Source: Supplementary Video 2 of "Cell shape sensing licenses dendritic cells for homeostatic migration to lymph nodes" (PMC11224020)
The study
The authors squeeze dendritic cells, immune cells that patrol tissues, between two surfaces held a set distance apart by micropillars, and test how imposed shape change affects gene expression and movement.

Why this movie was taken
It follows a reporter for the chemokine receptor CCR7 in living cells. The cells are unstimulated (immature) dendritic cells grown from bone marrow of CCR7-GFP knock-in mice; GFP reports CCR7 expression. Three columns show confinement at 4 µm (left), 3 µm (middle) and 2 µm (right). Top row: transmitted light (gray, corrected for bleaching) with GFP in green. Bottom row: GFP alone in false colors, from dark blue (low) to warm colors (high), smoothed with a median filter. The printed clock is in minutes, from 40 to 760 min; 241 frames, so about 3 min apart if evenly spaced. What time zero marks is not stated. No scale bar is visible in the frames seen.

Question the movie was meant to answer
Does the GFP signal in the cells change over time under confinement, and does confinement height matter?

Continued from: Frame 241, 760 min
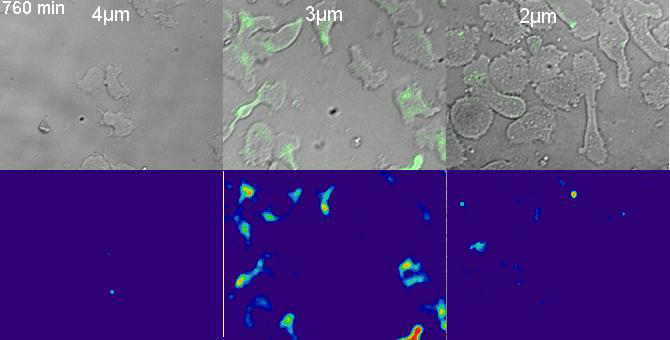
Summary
Immature dendritic cells patrol tissue, and CCR7, normally low, lets them follow chemokines to lymph nodes. Here cells crawl and reshape under fixed ceilings while GFP reports CCR7 expression. At 40 min reporter is low: spots in one cell at 4 µm, faint patches at 3 µm and almost nothing at 2 µm. At 3 µm it rises slowly from about 85 min to about 350 min, a delay that fits transcription and GFP maturation. Reporter area grows more than tenfold while cell cover grows about 1.5-fold, so signal per cell rises roughly fivefold. It then plateaus, and the signal in view swings mainly because expressers crawl in and out; one stays bright at the edge for nearly three hours (532–706 min). At 4 µm most cells carry only dots, but a few strong expressers appear, mainly at 520–575 min and in a cell at the field's edge. At 2 µm cells also move and deform, with occasional patches and a weak rise after about 660 min. In other cells, nuclear membrane tension activates cPLA2 (PMC12716060); that may link squeezing to CCR7 here, but the movie does not show it.

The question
The movie answers partly. Reporter does increase under 3 µm confinement: compare 40 min with 349, 442, 523 and 760 min. Height matters in these fields: reporter covers about 7–12% of the 3 µm field after 220 min, but averages under 1% at 4 and 2 µm. The relation is not "tighter means more"; 3 µm exceeds both. Crowding alone is an unlikely cause, because the 2 µm field is crowded at 760 min yet nearly dark. The columns may not share one brightness scale, so the extent and pattern of signal are safer to compare than its colour. There is one field per height, no unconfined control and constant cell turnover. The 3 µm field also starts with slightly more signal, so the movie cannot prove induction cell by cell or exclude differences between preparations.

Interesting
First, several 3 µm expressers show rings or crescents around a dim centre (349, 442, 523 min), and one cell turns an arc into a cap and back into a ring (322–361 min). I attributed the dim centre to a nucleus displacing cytoplasmic GFP, but free GFP usually enters nuclei, so the GFP may be excluded or membrane-associated, or the centre may be another organelle. The pattern is clear, its cause uncertain; a DNA dye and confocal sections would test it.

Second, strong and dim cells coexist under the same 3 µm ceiling. The lasting edge expresser sits beside a large round disc that stays dim for about 100 minutes. Differences in nuclear size, maturity or squeezing history could set each cell's threshold. Heterogeneity is certain, its cause a guess; tracking single cells with a nuclear marker while measuring nuclear flattening would test it.

Third, why does tighter squeezing at 2 µm give less reporter? One disc there holds its place and stays dark for the whole 12 hours, but its surface keeps changing about as much as other discs', and round, poorly moving WASp-knockout cells in the study's Supplementary Video 5 are described as alive, so darkness need not mean death. In Supplementary Video 3, nuclei at 2 µm rupture and reseal repeatedly; perhaps rupture releases the tension or disturbs the signal that a 3 µm squeeze sustains. That is a guess; a nuclear-leak marker alongside CCR7-GFP, with a viability dye, would test it.

